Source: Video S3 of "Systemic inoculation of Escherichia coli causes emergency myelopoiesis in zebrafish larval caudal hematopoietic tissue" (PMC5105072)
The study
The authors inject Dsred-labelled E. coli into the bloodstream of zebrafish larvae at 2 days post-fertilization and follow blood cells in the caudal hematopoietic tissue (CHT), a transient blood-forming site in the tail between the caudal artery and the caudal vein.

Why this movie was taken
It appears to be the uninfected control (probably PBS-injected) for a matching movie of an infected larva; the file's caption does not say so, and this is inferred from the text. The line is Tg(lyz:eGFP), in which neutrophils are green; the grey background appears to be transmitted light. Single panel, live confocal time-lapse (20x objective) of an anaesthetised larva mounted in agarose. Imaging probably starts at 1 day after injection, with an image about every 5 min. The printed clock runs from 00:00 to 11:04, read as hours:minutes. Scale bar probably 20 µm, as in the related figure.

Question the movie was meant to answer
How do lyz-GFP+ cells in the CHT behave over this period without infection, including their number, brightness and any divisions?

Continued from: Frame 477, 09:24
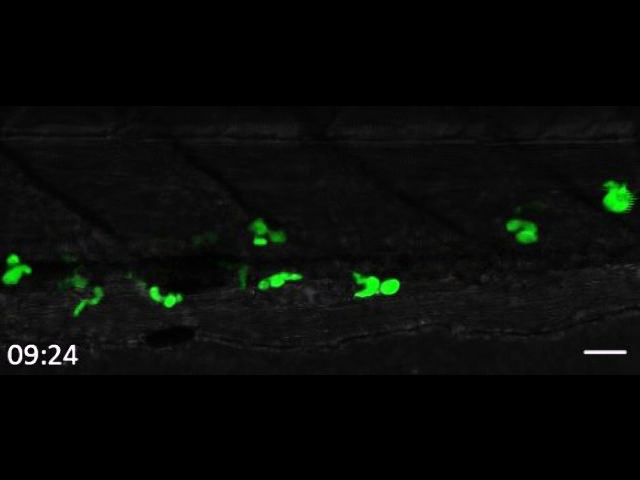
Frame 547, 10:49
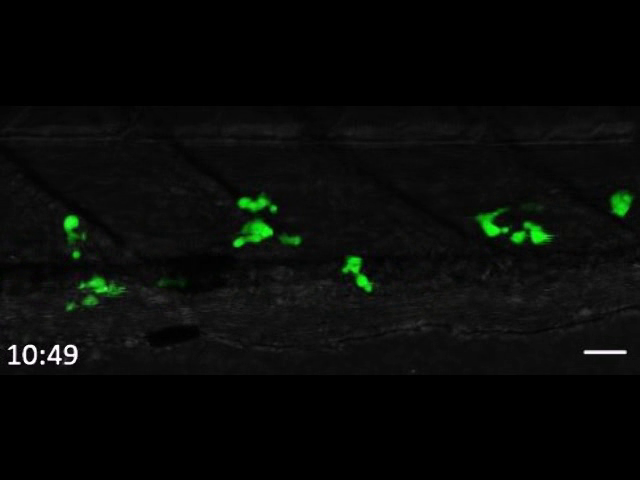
A second division is possible, which would mean some moving lyz-GFP+ cells can still proliferate without infection, but a meeting of two rovers explains the images as well. Cell 2, tagged from 09:49, apparently crawls along the CHT border at about 2 µm/min and is a compact, bright, notched body by 10:04. A bright rover trailing a thin tail nearby at 10:04 gives way by 10:09 to a bright neighbour pressed against cell 2, probably the same rover. At 10:14 the authors' tags mark two touching bodies here, a rounded 2a and a longer 2b; by 10:19 they have parted in opposite directions at roughly 5 µm/min and lie more than 50 µm apart. Two bright cells met and two left. I see no smooth mitotic sphere or cleavage, 2b covers over twice 2a's area, and GFP around the site does not rise. A dim body that leaves dorsally could be the new cell dorsal to the left resident, so a missed daughter is not excluded.

2a's likely successor is elongated and dim by 10:34, and I cannot follow it to 10:49. 2b's likely successor becomes compact, then two connected lobes, perhaps a constricted crawler or a pair.

The left resident brightens as its parts merge, probably partly through overlap. The left CHT cells scatter and regroup, so local division, even if real, stays small beside traffic.

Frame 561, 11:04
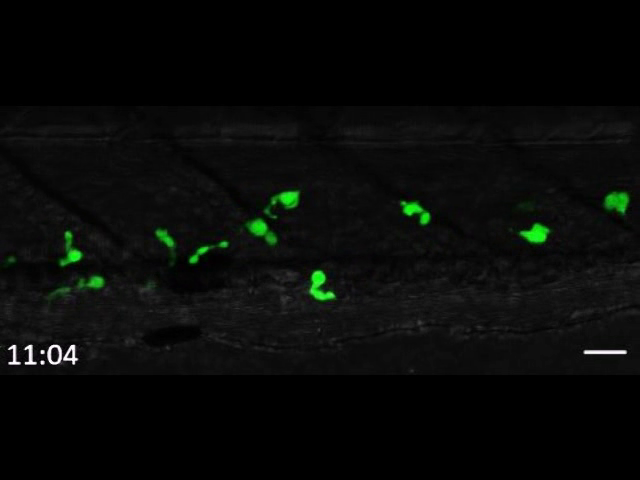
The 2b candidate resolves as one crawling cell rather than a pair. Its two lobes stretch along the CHT with a thin stalk at 10:54, contract into one oval by 10:59, then extend a curved process by 11:04. Cell 2's division remains possible but unproven.

The left resident's brightening was indeed mostly overlap: a bright rover slides off it by 10:59 and crawls toward the pigment patch at 2–3 µm/min, leaving the dimmer resident behind. A dim cell at that patch apparently emerges brighter on the muscle side, again fitting shading. Near the branched resident, a rover leaves at roughly 4–5 µm/min, curls into a C and straightens, probably reorienting its leading edge, while the far dorsal resident only reshapes.

The movie ends with about a dozen bodies, as it began, and no sustained rise in GFP. Without infection, patrol and exchange across the field dominate, with one very probable division and no visible net expansion.

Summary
The caudal hematopoietic tissue houses myeloid progenitors and exchanges neutrophils with nearby tissue. In this probable uninfected control, lyz-GFP+ cells form a sparse, mobile population. Rovers crawl by amoeboid movement at roughly 2–7 µm/min (if the bar is 20 µm): they stretch, extend thin processes, pause rounded and often reverse. They cross between the CHT and the muscle in both directions, as expected of patrol without a strong shared cue. Residents over the muscle mostly reshape in place while rovers touch them and leave; the far dorsal one holds its post from 00:00 to 11:04.

Cell 1 drew in by 01:29, was a smooth sphere at 01:34–01:39, and was two lobes tagged 1a and 1b by 01:44, so it very probably divided. Its GFP then stayed together at one place, and that body showed two parallel parts at times from 03:54, most clearly at 06:49–07:04. A second division, tagged 2a and 2b at 10:14–10:19, is unproven: two bright rovers that met and parted would look the same. Gatherings in the left CHT, as around 05:49 and 08:49, dispersed within about half an hour. The movie ends with about a dozen bodies, as it began.

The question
The movie answers this partly. Movement is clear: cells patrol and exchange across the field without lasting clusters. Number stays at about 10–14 visible bodies, 11 at 00:00 and about 12 at 11:04, so there is no visible net expansion; edge traffic and overlap prevent an exact count or a production rate. Brightness differs between cells and fluctuates with rounding, overlap, depth and pigment shading. Cell 1 brightened on rounding while its total GFP stayed level, which is concentration, not new expression. No population-wide rise appears; at 06:09 the GFP-bright area falls by about a third in one image while the background brightens, so brightness before and after is not comparable. Division is rare: one very probable (01:29–01:44) and one doubtful (10:04–10:19). In the companion movie with red bacterial signal, probably the infected larva, lyz-GFP+ cells pack the CHT, their area is three to five times larger, and the authors tag eight dividing cells in 11 hours. With far more cells there, and one larva each, this does not show a higher rate per cell.

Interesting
First, the probable division of cell 1 suggests that some lyz-GFP+ cells are not terminally mature, in line with earlier time-lapse of dividing lysC-GFP cells in this part of the tail [PMC1877083]. It could be a neutrophil precursor or a labelled macrophage. I am fairly sure of the division, less so than if the daughters had moved apart, and unsure of the identity. A nuclear histone reporter combined with mpx and mpeg1 reporters, imaged every minute, would test both.

Second, the stationary residents may be macrophages, a subset of which lysC reporters label [PMC1877083]. The far dorsal one shows dark gaps at 07:59, possibly vacuoles. Confidence is low to moderate, since a rover also paused beside cell 1's place for more than an hour (04:29–05:44). An mpeg1 reporter would identify them, and macrophage depletion would show whether they disappear.

Third, rovers repeatedly visit residents, as at 02:19 and 04:04, and one apparently stayed from 08:19 until about 09:09. This could reflect weak attraction, adhesion or a shared tissue path. Confidence is low, because overlap in depth mimics touch, and one visit (shown at 03:29 and again at 03:39) comes from a repeated image. Three-dimensional tracking against randomized paths, then laser ablation of a resident, would show whether visits depend on it.

